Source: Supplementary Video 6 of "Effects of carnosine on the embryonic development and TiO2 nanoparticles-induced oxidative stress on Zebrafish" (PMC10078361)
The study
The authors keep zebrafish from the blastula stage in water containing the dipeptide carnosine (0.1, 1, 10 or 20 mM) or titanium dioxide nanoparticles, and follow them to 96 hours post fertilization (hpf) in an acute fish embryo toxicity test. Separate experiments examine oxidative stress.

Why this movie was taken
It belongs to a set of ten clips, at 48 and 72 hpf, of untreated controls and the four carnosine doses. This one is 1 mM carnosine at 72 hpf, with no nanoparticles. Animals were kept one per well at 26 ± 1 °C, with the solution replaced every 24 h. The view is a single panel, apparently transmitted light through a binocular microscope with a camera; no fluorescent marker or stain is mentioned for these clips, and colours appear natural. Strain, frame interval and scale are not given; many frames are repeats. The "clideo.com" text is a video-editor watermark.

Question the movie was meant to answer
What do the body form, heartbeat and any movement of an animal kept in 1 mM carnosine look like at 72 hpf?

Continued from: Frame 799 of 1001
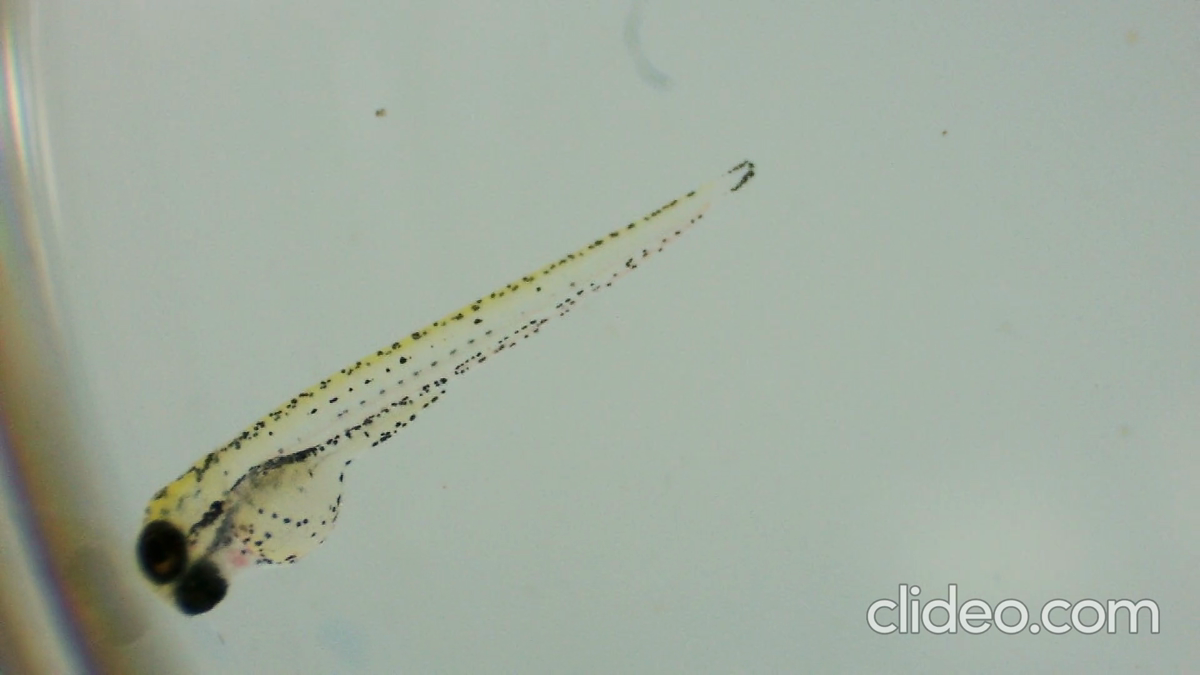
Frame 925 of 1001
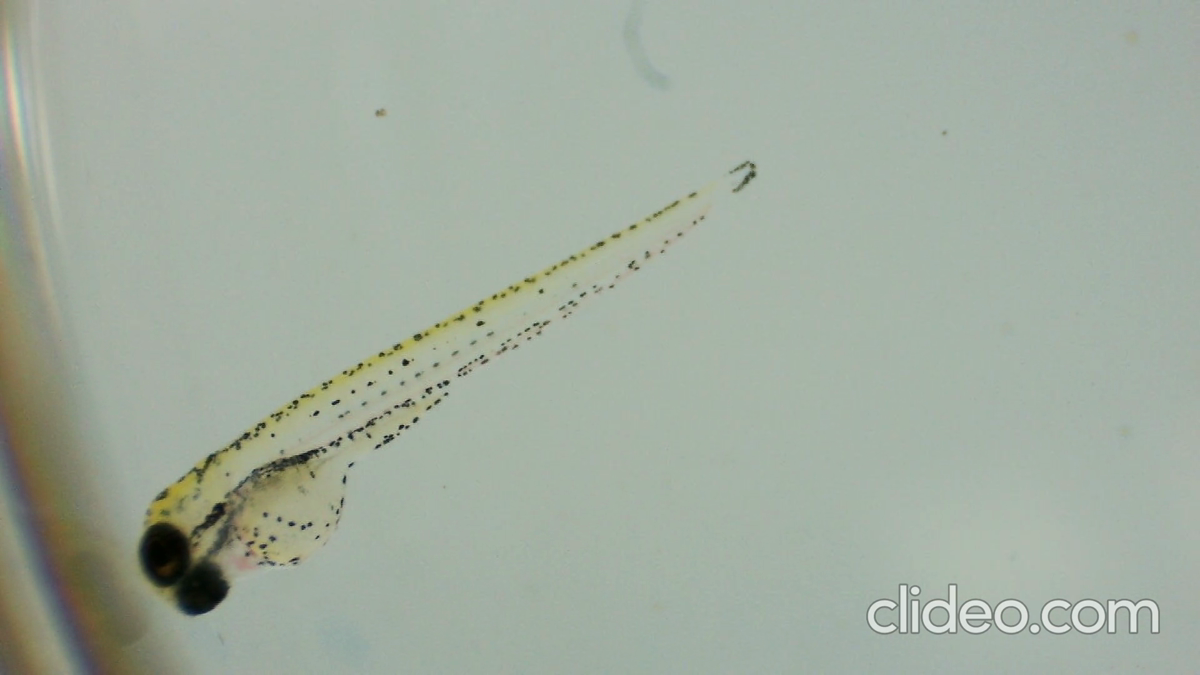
The larva finishes settling and then lies still while its heart beats on. Within the first ten frames or so the last of the roll reverses, the eyes regain their resting spacing and the yolk melanophores their arrangement, and the body stops advancing along the wall. No further push comes for the rest of the interval, a pause of more than 20 heartbeats and longer than any between the seven pushes. The head eases back very slightly, as contact with the wall or floor relaxes, but tail and trunk hardly move. Why the pushes stop is not shown; the bout may simply have ended, or the head may have come to a stable rest against the wall.

The heart's haemoglobin-tinted patch goes through about 23 beats with the same period and the same offset between its two areas as before the pushes, so this brief activity left no lasting change in rhythm that can be detected. The momentary compact and spread forms are phases of that cycle. The yolk and heart outlines show no developing oedema, so visible form stays intact at 1 mM carnosine.

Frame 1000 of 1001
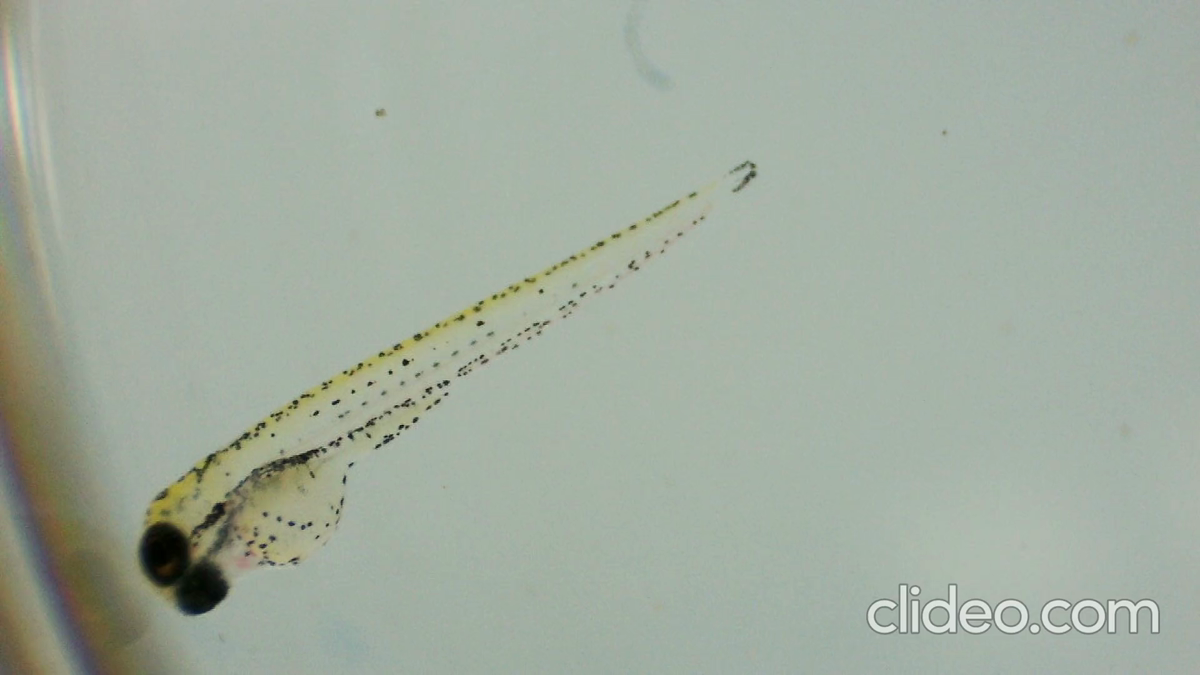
The heart is still beating regularly as the clip ends, in a larva that now lies at rest. Its haemoglobin-tinted patch cycles about 14 more times, with a period within about 1% of that at the start and the two areas still filling in turn. Eyes, yolk melanophores and tail tip all hold their positions, so the body's own motion cannot account for the change.

Over the whole clip, this larva in 1 mM carnosine shows a straight axis, well-pigmented eyes and skin, a yolk reserve without obvious oedema, and a steady heartbeat. After a long rest it made seven weak headward pushes, each with a roll that reversed, and moved a few percent of its length before resting again. These were probably its own muscle contractions, although no bend or fin stroke is resolved. No strong swimming bout and no touch test is seen, so its full capacity to swim is untested. One animal without a frame interval to give beats per minute cannot show benefit or subtle harm; that needs the control and replicate larvae.

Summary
A zebrafish larva at 72 hpf lives on yolk while its two-chambered heart drives haemoglobin-bearing blood through a closed circulation and spinal circuits can drive trunk muscle in brief bouts. The frame interval is unknown, so times are frame numbers or heartbeats. This larva is hatched, straight and well pigmented, with a yolk reserve and no evident inflated swim bladder. Its heart beats regularly throughout, about once every 5.3 to 5.4 frames, and two neighbouring areas of blood fill in turn. From frame 1 to 505, about 94 beats, the body does not move. Between frames 505 and 805 it makes seven short headward pushes, starting near frames 507, 548, 579, 609, 664, 740 and 784. Each comes with a roll that turns more belly toward the viewer and then reverses, and stillness separates them. The body ends about 3% of its length farther forward, with its head about 7% farther toward the belly side, probably guided by the well wall. It then rests to the end. No oedema develops.

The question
The movie answers much of it. Body form: frames 1, 379 and 1000 show a straight axis, melanised eyes, patterned skin and a yolk and heart region without obvious swelling, although jaw, fins and chamber walls are not resolved. Heartbeat: the rhythm is regular, the period changes by about 1% from start to end, and the two areas stay offset by a little over a third of a cycle, as atrium and ventricle would. Beats per minute cannot be given without the frame interval, and undersampling could hide a faster count. The 0.1, 10 and 20 mM clips at this age show blood signals with periods within about 4% of this one per frame, but the control clip gave no peak that could be matched safely. Movement: seven weak pushes, probably self-driven, with no strong swimming bout and no touch test. One larva per dose cannot show a carnosine effect.

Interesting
First, the pushes look like a motor act rather than drift. They are pulsed, headward, variable in spacing and always end in the same posture, while marks in the well stay fixed. The larva lies partly on its side, so trunk bends would run along the line of sight and hardly show in outline. In swimming larvae, removing the pectoral fins does not change thrust or roll stability (PMC4097112), which favours small axial contractions. The 20 mM clip shows similar push-and-relax steps, while the control larva lies almost still, but the animals are too few to read a dose effect. I am fairly confident of the events and moderately of the cause. An overhead and a side camera together, with anaesthetised larvae in the same well, would test it.

Second, many trunk and yolk melanophores are small, compact spots, while those on the control larva look broader. Melanosomes may be aggregated, as in larvae adapting to a bright background, which would imply working retinal and hormonal control. Confidence is low, because lighting and view differ between clips. Imaging after dark and light adaptation at each dose would test it.

Third, reddish tint persists at the yolk margin nearer the back and along the ventral tail, probably blood in the cardinal and caudal vessels. Unlike the heart, the tail tint shows no pulsation at the heart's rhythm. Steady venous flow, poor sensitivity or stagnant blood would all look like this; tracking erythrocytes at high frame rate, for example in gata1:dsRed larvae, would separate them.

